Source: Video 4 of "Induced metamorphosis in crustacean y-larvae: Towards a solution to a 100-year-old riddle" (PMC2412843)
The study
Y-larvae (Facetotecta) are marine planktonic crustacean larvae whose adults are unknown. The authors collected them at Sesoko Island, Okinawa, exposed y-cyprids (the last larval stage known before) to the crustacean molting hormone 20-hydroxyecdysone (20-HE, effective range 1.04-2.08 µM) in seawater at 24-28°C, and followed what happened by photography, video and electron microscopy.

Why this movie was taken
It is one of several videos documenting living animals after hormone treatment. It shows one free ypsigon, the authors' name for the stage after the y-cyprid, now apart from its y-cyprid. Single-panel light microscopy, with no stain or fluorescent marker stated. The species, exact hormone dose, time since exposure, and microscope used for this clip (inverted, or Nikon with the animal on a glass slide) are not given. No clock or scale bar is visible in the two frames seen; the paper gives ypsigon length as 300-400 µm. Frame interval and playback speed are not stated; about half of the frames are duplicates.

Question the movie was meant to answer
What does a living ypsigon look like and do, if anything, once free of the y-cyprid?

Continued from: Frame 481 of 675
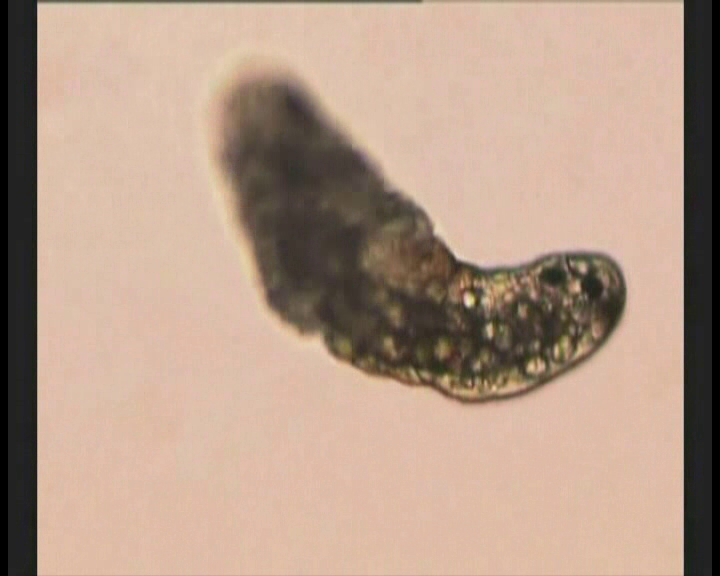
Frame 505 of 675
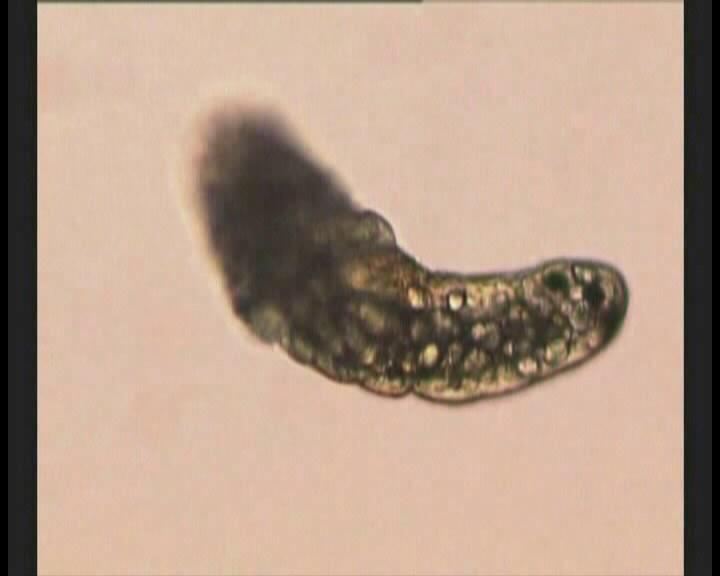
The ypsigon reaches its deepest bend and then starts to let it out. The dense half swings several degrees further inward, slows and reverses about midway, then turns steadily outward while moving away from the slender tip. The trunk between them lengthens: its globules spread apart, though the two dark spots in the slender tip keep their spacing. Longitudinal muscle on both flanks, especially the concave one, is probably relaxing. Fluid pressure, elastic recoil or circular muscle could supply the extension, but a trunk levelling into the focal plane would look similar.

The dense half stays strongly blurred from the peak of the bend through the return, while the slender end stays sharp. It therefore remains tilted out of plane after it has begun to swing back, as in the earlier rocking, where the blur also outlasted the inward bend.

Where the halves meet, a translucent rounded lobe sharpens on the concave flank, with a smaller one opposite. I read the convex shoulder as a kink, but paired lobes may be one soft fold encircling the body. Convex trunk folds deepen toward the slender half as the bend opens. There is still no crawling.

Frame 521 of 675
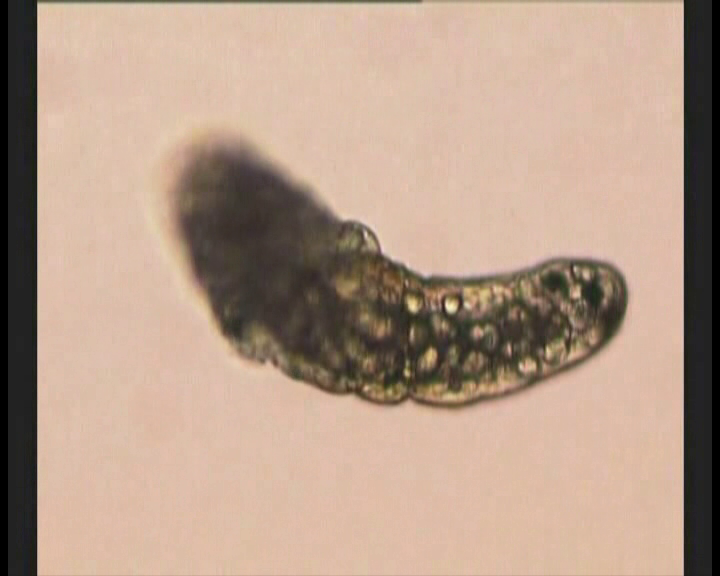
The ypsigon continues to unbend, swinging its dense half outward at a fairly steady, unhurried pace while the slender tip and its two dark spots stay put. The concave flank opens between the rounded lobe and the trunk, but the trunk globules beyond keep nearly the same spacing, so this is now mainly bending at mid-body rather than further paying-out of the trunk. Concave-side longitudinal muscle is probably relaxing; a gentle pull on the convex side or elastic recoil could supply the movement.

The convex notch tightens, and a thin transverse line becomes clear from it across most of the trunk toward the concave wall. This suggests that the notch is the edge of a fold running around the body, possibly at a repeated internal boundary, though a change in tilt could simply bring it into view. The concave lobe sharpens into a thin-walled, translucent bulge, while the dense tip stays blurred and probably out of plane. No crawling appears.

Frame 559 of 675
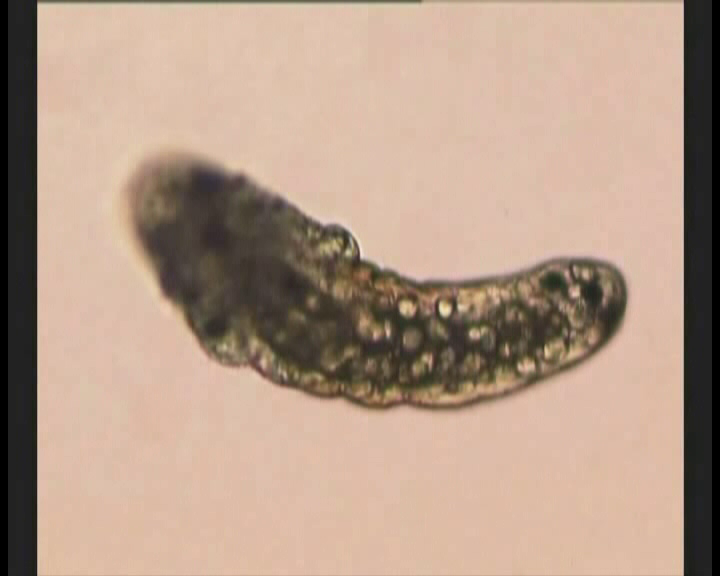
The ypsigon now extends its mid-body more than it unbends. The dense half is pushed away from the slender tip with hardly any turning, mostly early in the interval; it then nearly holds and begins to swing outward only at the end. It travels about a twentieth of body length, while the slender tip and its two dark spots stay in place. The translucent lobe moves away from that tip and from the nearest pair of trunk globules, so the stretch behind the hinge lengthens. Concave-side longitudinal muscle is probably relaxing, with fluid pressure or elastic recoil pushing the body out. The slow, fading movement does not require a strong opposing contraction.

The dense half also regains internal detail, and globules appear in the formerly murky region beside it while the slender end stays equally sharp. It is therefore probably levelling toward the focal plane, which would account for some of the apparent extension.

The mid-trunk convex notch shallows and its transverse line is no longer distinct, so I should not take that line as a permanent internal boundary; a temporary fold fits better. The lobe persists, though, as does the notch where the two halves meet, suggesting more lasting features there. Crawling is still not seen.

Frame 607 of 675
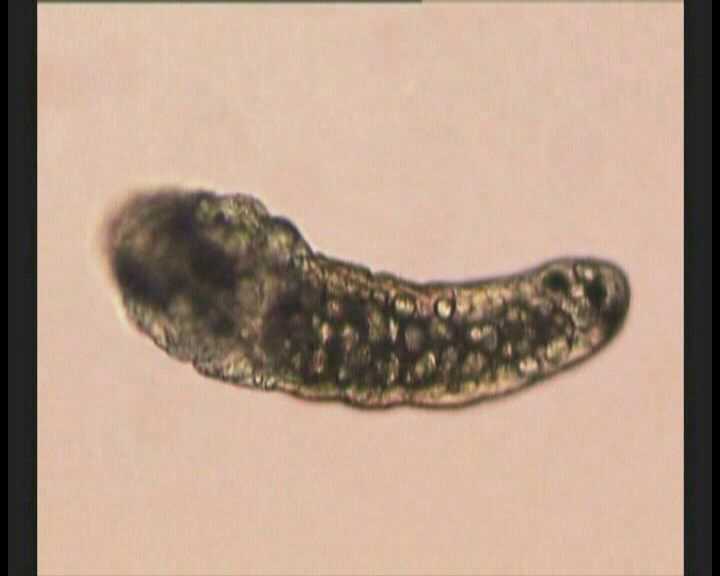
The ypsigon continues to extend its mid-body while the dense half swings outward. The concave lobe recedes steadily from the slender tip and from the nearest globule pair, fast at first and then slower, with both references almost fixed. Longitudinal muscle is probably relaxing, with recoil or internal pressure paying out the trunk.

The dense tip follows a different course: it swings outward, draws in slightly as it blurs, then moves steadily away from the trunk and regains detail. The slender end stays sharp, so the dense half probably tilts and then levels, adding apparent length. Rows of globules and the rounded end of the dark trunk mass emerge, with a paler zone between this mass and the dense half.

The lobe flattens into one of two adjoining bulges, and the convex notch nearly smooths out. Neither is therefore as lasting as I suggested; slack body wall gathered by contraction and released by extension fits better. The animal reaches, but its slender end does not follow, so it is still not crawling.

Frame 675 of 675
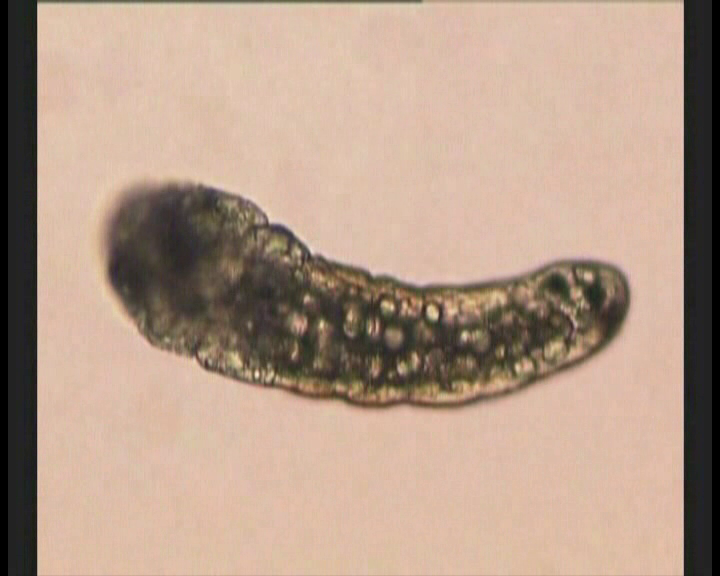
The ypsigon's reach has ended, and now its contents move inside a nearly still body. The trunk globules and rounded dark mass slide toward the dense half, mostly in the first half of the interval, and nearly close the pale zone. The slender tip, its two dark spots and the main wall notches barely move, so this is not body travel. Wall muscle or pressure is probably pushing soft, loosely tethered tissue lengthwise. The dense half blurs, so tilt or roll may contribute. Because the contents can slip within the wall, the changing globule distances I used to infer extension were less reliable than I implied.

The animal then holds nearly still as the clip ends. Overall, this limbless body bends repeatedly in both directions, probably using opposing wall muscles, but never crawls. In rhizocephalan barnacles, a worm-like stage, the vermigon, enters a host; soft, flexing simplicity here could suit similar parasitism, but no host or invasion is shown.

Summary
The ypsigon is a limbless, soft-bodied animal that moves by deforming its body wall. Longitudinal muscles on opposite flanks probably shorten in turn against fluid and soft tissue inside a thin, flexible cuticle. Refractile globules, probably lipid or vacuolated cells, fill the trunk.

The animal began in a smooth curve (frame 1), made a small quick inward flexion (frames 13-21) and swayed slowly. It reached out with its dense end near frame 189, as the convex wall creased, then swung it outward in steps to a nearly straight pose (frames 217-269). It bent strongly inward by frame 301 and then shortened its trunk (frames 301-343); the bend moved to mid-trunk, where both flanks crimped (frames 339-379). Repeated inward and outward rocking followed (frames 383-465), then an accelerating bend that was deepest near frame 488, with the dense half tilted out of focus. From about frame 491 the animal slowly unbent and seemed to lengthen, smoothing many folds. It ended gently curved and nearly still (frame 675). Real durations are unknown because the frame interval is not stated.

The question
The movie answers this partly. Its appearance is clear: a free, slug-like body with no visible limbs or jointed plates, packed with globules and dark masses (frames 1, 359, 675). It is also clearly active. It bends both ways while the slender end stays nearly in place (frames 245, 287-301, 383-481), which drift or refocusing cannot explain. Between frames 301 and 383 the whole body also shifted: the slender end moved about a tenth of body length and came almost all the way back, so there was no net travel. The reversals and accelerating strokes make muscle the likely cause, but no muscle is visible, and the comparable rhizocephalan vermigon is self-motile although only four cell types are described in it (PMC2678073). Some apparent changes in length may be tilt. The dense end is probably the front, because in another video of the study a different ypsigon leaves its y-cyprid with the pigmented end leading. I saw no crawling, swimming, sustained peristalsis, feeding or host entry, so the purpose of the movement remains open.

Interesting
1. Both flanks crimp at the same level in mid-trunk (frame 359), then largely smooth (frame 675). This could mark repeated muscle or remnant segments, or only slack cuticle. Confidence in the crimping is high, in segmentation low. Phalloidin staining, electron microscopy and *engrailed* expression would test it.

2. Two compact dark spots in the slender tip keep their spacing through large bends (frames 481, 675), and others lie in the dense half. They could be pigment, waste deposits or larval remnants. Those in the dense, probably anterior half could include eyes, although a barnacle cyprid expels its compound eyes at metamorphosis (PMC3364257). Confidence in their persistence is high, in their identity low. Filming eye pigment through the molt, then sectioning the same animal, would show their origin.

3. Trunk contents slid inside a nearly still wall between frames 607 and 675. Material next to the dense half moved about 5-8% of body length, while most wall marks moved about 1% or less, suggesting loosely tethered tissue in a fluid-filled space. Confidence in the sliding is moderate, because roll or a change of depth could mimic part of it. Fast three-dimensional imaging with a lipid dye would track the globules relative to the cuticle and show whether they are fuel stores.

